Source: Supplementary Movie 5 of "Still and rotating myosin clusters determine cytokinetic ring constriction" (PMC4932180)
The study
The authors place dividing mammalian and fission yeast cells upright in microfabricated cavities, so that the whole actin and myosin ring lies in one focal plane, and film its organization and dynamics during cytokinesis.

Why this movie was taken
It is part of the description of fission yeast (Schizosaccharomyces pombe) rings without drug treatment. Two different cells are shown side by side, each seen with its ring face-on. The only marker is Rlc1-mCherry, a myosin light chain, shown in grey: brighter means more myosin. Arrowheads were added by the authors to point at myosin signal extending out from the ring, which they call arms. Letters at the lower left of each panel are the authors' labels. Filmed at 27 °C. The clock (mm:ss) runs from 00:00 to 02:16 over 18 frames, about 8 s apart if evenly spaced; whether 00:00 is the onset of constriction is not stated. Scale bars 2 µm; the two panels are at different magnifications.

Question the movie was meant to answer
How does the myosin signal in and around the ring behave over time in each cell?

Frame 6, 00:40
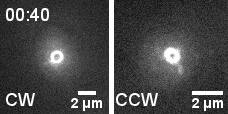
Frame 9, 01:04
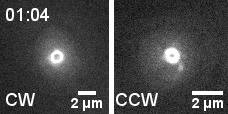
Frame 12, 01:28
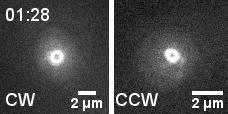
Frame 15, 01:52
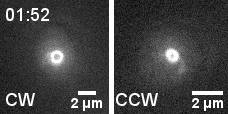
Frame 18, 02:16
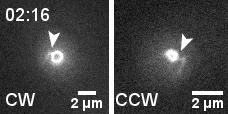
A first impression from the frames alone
Two inward and counter-clockwise excursions of arm myosin end at nearly the same place, as if on a fixed curved track. Seen: a compact patch sits close to the ring at 01:28, myosin then reappears farther out and more clockwise at 01:52-02:00, and by 02:16 a bright inner end lies close to the ring again at nearly the same angle and distance as at 01:28. Inference: steady ring rotation at about 20° per minute should have put the second end point roughly 15° ahead. Near coincidence suggests myosin repeatedly slides inward along a persistent curved bundle, so some of the apparent counter-clockwise travel could be motion along the arm rather than turning of the ring. My earlier notes treated the overall base shift mainly as ring travel, and this is a specific alternative.

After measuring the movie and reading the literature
Myosin revisits one path on a stalled arm
In one dividing fission yeast cell, the brightest myosin on an arm beside the ring shifted inward, back out and inward again along nearly the same curved path, during the last minute of a film in which that arm, described by the authors as rotating, had almost stopped turning.

Late in constriction, fission yeast rings carry myosin-rich arms. The source paper takes their changing angle as further proof of rotation. The first reader suspected that, in the CCW cell, some of that turning is myosin travelling along a fixed arm.

What cannot be tested comes first: the only marker is Rlc1, frames are 8 s apart, and the small saturated ring offers no mark of its own rotation. The finding is two excursions of one arm in one of two cells. No other movie opened could test it.

The observation holds. A patch goes from 1.20 µm at 293° to 0.73 µm at 335° by 01:28. Signal is back at 1.13 µm, 302° at 01:52, and ends at 0.77 µm, 340° at 02:16. The end points differ by 5°.

Was the arm still? Turning the first path onto the second needs 6° (2-10°), not the 16-22° expected from steady turning. The whole arm in frames 10-12 matches frames 16-18 at 0° (noise range 0-1°). Over an equal 48 s earlier, the same measurement finds 16°, and it finds -64° in the CW cell, so it can detect turning. Pairs starting at frames 6-9 still turn by 6-31°. So the arm turned first and had stalled by about frame 10. A persistent track is supported late and rejected for the whole film.

Was it sliding? This is less secure. In frames 15-18 the brightness moves inward in order. But the first excursion loses half its intensity and jumps 0.26 µm between frames 11 and 12, and in frames 12-15 the brightness shifts back outward. One body sliding inward, patches flashing on a still arm, or a flexing base remain open; I give sliding about 40%. Speeds of 0.9 and 1.8 µm/min lie near those of ring myosin clusters, but clusters live only 24 s on average.

The paper does not report this. Fig. 3e prints this cell at 0, 48 and 124 s and skips the reset; Supplementary Figs 8-10 show arms as stills or clusters inside the ring. Huang et al. describe Rlc1-containing bundles expelled outward from rings in both fission yeasts, and a rotating bundle; Tyree et al. describe shedding along the septum. What remains new is brightness revisiting one path on a stalled arm. It is a caution, for one cell, against equating arm angle with ring rotation, and a lead for fast two-colour imaging.

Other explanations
1. Steady rotation of ring plus arm (authors' reading): fits frames 1-11 and the CW cell; fails for frames 10-18 (0° where about 16° was expected). About 7% as sole account of the late phase. It is not refuted for the ring itself, whose rotation could not be read.
2. Flexing or pivoting base: base 336°, back to 320-330°, then 339°; moving brightness on a curved arm gives the same. About 18%.
3. Patches brightening and fading, or passing through focus, on a still arm without transport: favoured by the intensity loss and jump at frames 10-12, by 8 s sampling, and by fast exchange (FRAP half-time about 1 s; ring myosin clusters live 24 s on average, a check, shorter than excursion 1). About 33%. It keeps the fixed path but not the sliding.
4. Artefact (drift, arrowhead, display, compression): under 2%; centre steady, no repeated frames, arrowhead of frame 18 is off the patch.
Remaining 40%: sliding, as above.

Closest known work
Nearest: PMC5077295 (Huang 2016, opened). Rlc1-containing actomyosin bundles stay attached to contracting rings in S. japonicus and S. pombe, are expelled outward (1.9-2.2 µm/min, S. japonicus), and one actin bundle is marked as rotating; it cites the source paper's filaments. What is left as new: brightness revisiting one path on a stalled arm, including inward shifts. 
PMC11433389 (Tyree 2024, opened): Myo2 and Cdc15 are shed along the septum late in constriction; Myo51 peels move centripetally, but inside the ring. No inward shift along shed fragments in the passages read. 
PMC4932180 (source, opened): same movie, read as arm rotation.

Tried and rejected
Ring rotation from ring brightness: angular moments too weak or fixed near 135°. Fixed track over the whole film: rejected, arm sweeps about 16° between frames 3-5 and 9-11. Smooth one-way transport: not upheld, because of the jump at frames 11-12 and the outward shift in frames 12-15. Repeats in Movie 1 and actin in Movie 3: sampling or clutter. A check failed and was rerun as 16. Searches found no closer report of myosin moving inward on such bundles; open papers only, and the search returned much the same set each time.

